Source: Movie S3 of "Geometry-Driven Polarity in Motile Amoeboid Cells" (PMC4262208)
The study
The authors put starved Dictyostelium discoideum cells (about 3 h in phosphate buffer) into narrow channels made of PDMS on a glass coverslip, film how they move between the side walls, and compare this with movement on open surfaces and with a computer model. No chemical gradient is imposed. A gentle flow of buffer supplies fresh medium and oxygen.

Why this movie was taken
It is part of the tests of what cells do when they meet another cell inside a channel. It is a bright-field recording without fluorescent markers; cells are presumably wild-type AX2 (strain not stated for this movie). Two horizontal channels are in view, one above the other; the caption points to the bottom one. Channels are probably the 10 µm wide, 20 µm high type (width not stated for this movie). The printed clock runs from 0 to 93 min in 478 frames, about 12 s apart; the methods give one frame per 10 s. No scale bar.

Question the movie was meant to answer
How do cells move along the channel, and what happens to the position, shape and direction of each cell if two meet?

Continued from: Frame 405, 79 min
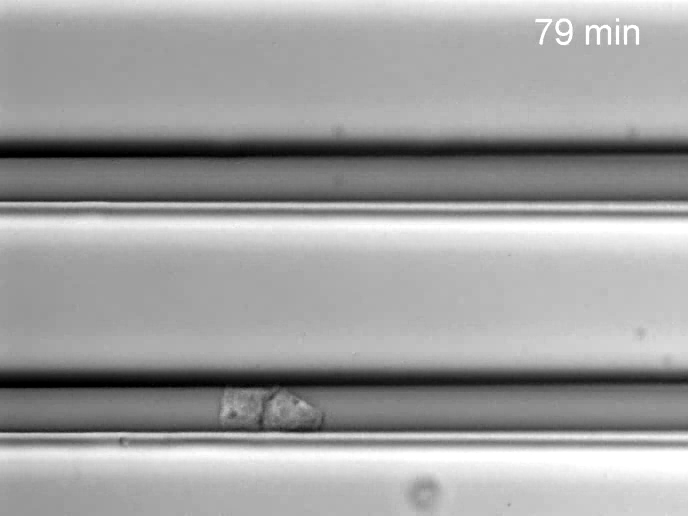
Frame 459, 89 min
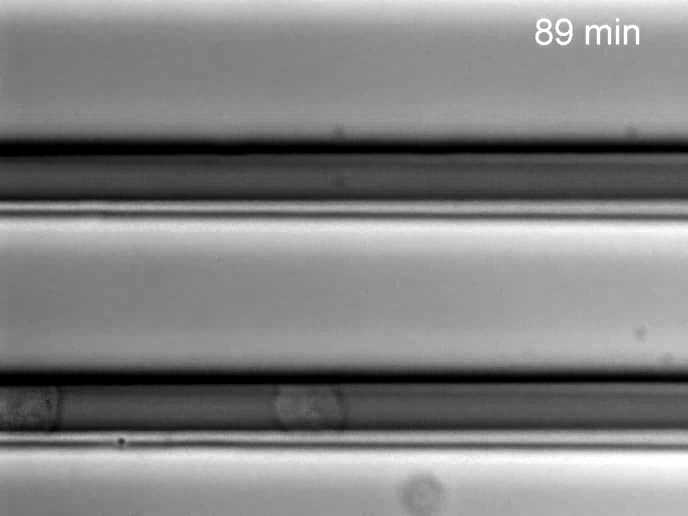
The newcomer reverses its polarity and backs out, so this second meeting ends in rebound rather than the side-by-side passing suggested at 79 min. Its corner falls back first, and from about 80 min its former rear pushes out, gaining 8 µm within about a minute while the boundary between the cells stays visible. Actin growth has therefore switched ends before contact breaks. The cells are apart by 82 min, and the newcomer retreats at about 5 µm/min, close to its approach speed. Its new rear trails along one wall at 84 min, then rounds up, as if a local adhesion released.

The resident responds as well. It is squeezed to about 12 µm long (if the channel is 10 µm wide) when its far lobe lets go at 79 min, then moves about 9 µm the other way by 84 to 85 min, at about 2 µm/min its fastest sustained move so far. It then turns and creeps 3 to 4 µm back by 89 min.

Contact probably triggered the newcomer's switch, since its direction had been stable, but a coincident spontaneous reversal is possible. Both membranes can be followed throughout, so identities are not in doubt. In the first meeting the outlines merged and the long cell came out on the far side, so the two encounters ended differently.

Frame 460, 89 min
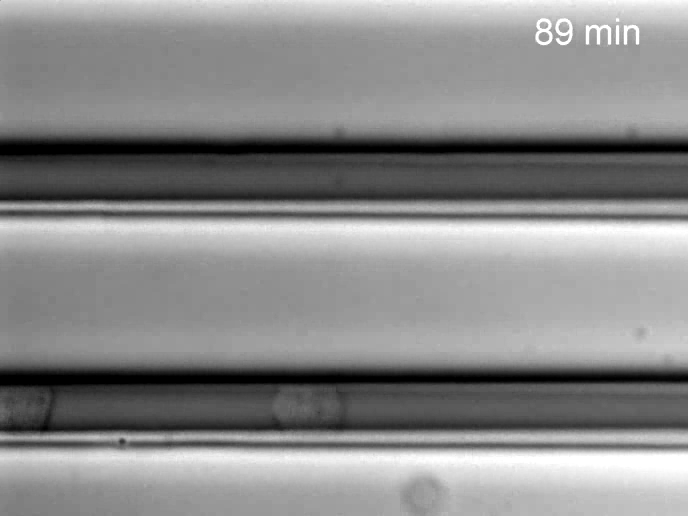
The newcomer keeps its reversed polarity and continues to leave, its trailing edge drawing in by about 1.5 to 2 µm in under a minute (if the channel is 10 µm wide). That is compatible with the retreat speed estimated before. Its rear, nearly straight and wall-to-wall a moment ago, is now slanted because it has withdrawn further along one wall than the other. Myosin II is probably contracting the whole rear while adhesion along the lagging wall releases more slowly, a milder version of the trailing seen at 84 min. Its leading end is out of view, so actin growth there can only be inferred.

The resident's slow creep in the same direction does not show over so short a step. Its end facing the newcomer holds its place, while its far end looks slightly rounder and may have drawn in by up to 1 µm, close to what its faint margin can resolve. With open channel on both sides it is not blocked; at under 1 µm/min on average since 85 min, its movement per frame is simply too small to see.

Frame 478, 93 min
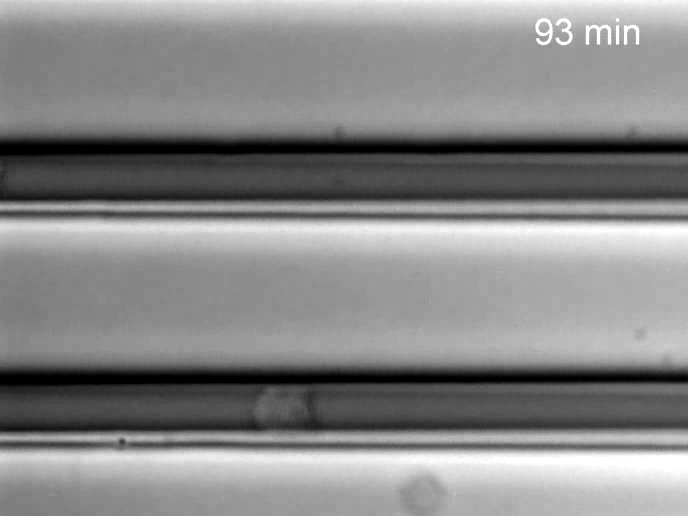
The resident keeps creeping the way the newcomer left, continuing the turn it made at about 85 min. Over almost 4 min its front advances about 4 µm and its rear draws in about 5 µm (if the channel is 10 µm wide), slightly faster than before, with the quickest rear retraction near the end. The cell becomes more compact behind a rounded front, suggesting that myosin II-driven contraction outpaces actin-driven extension. The dark line along its rear is on the same side of every cell here, leading or trailing, so it is optical and does not mark an end.

The newcomer leaves first, at nearly 6 µm/min; its slanted rear straightens by 91 min, as if the lagging adhesion had released. The resident could be following a cAMP signal, but its earlier lone reversals make spontaneous switching sufficient. At about 1 µm/min it is far slower, so persistence differs strongly between these cells in the same channel.

In the upper channel, a cell edge probably just enters view at 93 min.

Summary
Starved Dictyostelium cells probably crawl here by actin growth at a front and myosin II contraction at a rear, while the channel walls restrict them to advancing, stopping or reversing. From 0 to 7 min, one long lower-channel cell advances at about 6 µm/min (if the channel is 10 µm wide) and meets a shorter one. Their outlines merge into one, then two cells emerge by 13 min. The long cell leaves in the incoming direction at about 6 µm/min; the short one stays.

Alone from 28 to about 67 min, this resident repeatedly stalls and switches polarity without visible contact. It remains within about one cell length of its original position. A newcomer enters at about 67 min and touches it at about 78 min. At about 80 min the newcomer's former rear starts extending, and it retreats at about 5 µm/min. The resident moves about 9 µm the other way, turns at about 85 min and is still creeping back at about 1 µm/min at 93 min. Molecular activity is inferred, since nothing is labelled.

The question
Partly answered. Some cells spanning the channel move steadily at about 5–6 µm/min, but the resident usually spans it too and wavers at about 1 µm/min, so touching both walls does not guarantee persistence.

The meetings end differently. Between 7 and 13 min, the cells almost certainly pass, probably one above the other. The joint outline becomes shorter than the long cell alone, and afterwards the long cell (about 25 µm, with a large vesicle at its rear) is on the far side while the short one (about 15 µm) is where it was. Shape and direction survive. Between 78 and 82 min, a boundary stays visible, the newcomer becomes compact and then reverses, and the resident is squeezed and then moves away. Two meetings cannot establish a rule, though both reversal and walking past are known outcomes for other cells confined to narrow paths (PMC5161303).

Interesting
1. The resident switches polarity repeatedly while alone (28–67 min), whereas nearby cells cross steadily. Actin-rich fronts may compete at its two ends, or its development or adhesion may differ. The switching is well supported; the cause is a guess. Track isolated cells with actin and myosin II markers, varying starvation time and adding cAMP receptor inhibitors.

2. The newcomer's former rear extends before contact breaks (about 80 min), and the resident then makes its fastest sustained move, away from the contact. Touch or resistance may have triggered new fronts, as in contact inhibition of locomotion in other cells. The order is clear, but causation is uncertain because spontaneous reversals occur and the first meeting caused none. Compare reversal rates after contact with cells, inert obstacles and open channel, and image actin or PIP3.

3. A dome-shaped cell in the upper channel crawls along one wall at about 4 µm/min (0–18 min), so bridging is not essential for steady movement. That is fairly certain in this view, but contact with the floor or ceiling is hidden. Three-dimensional membrane imaging and adhesion mutants would test which surfaces provide traction.

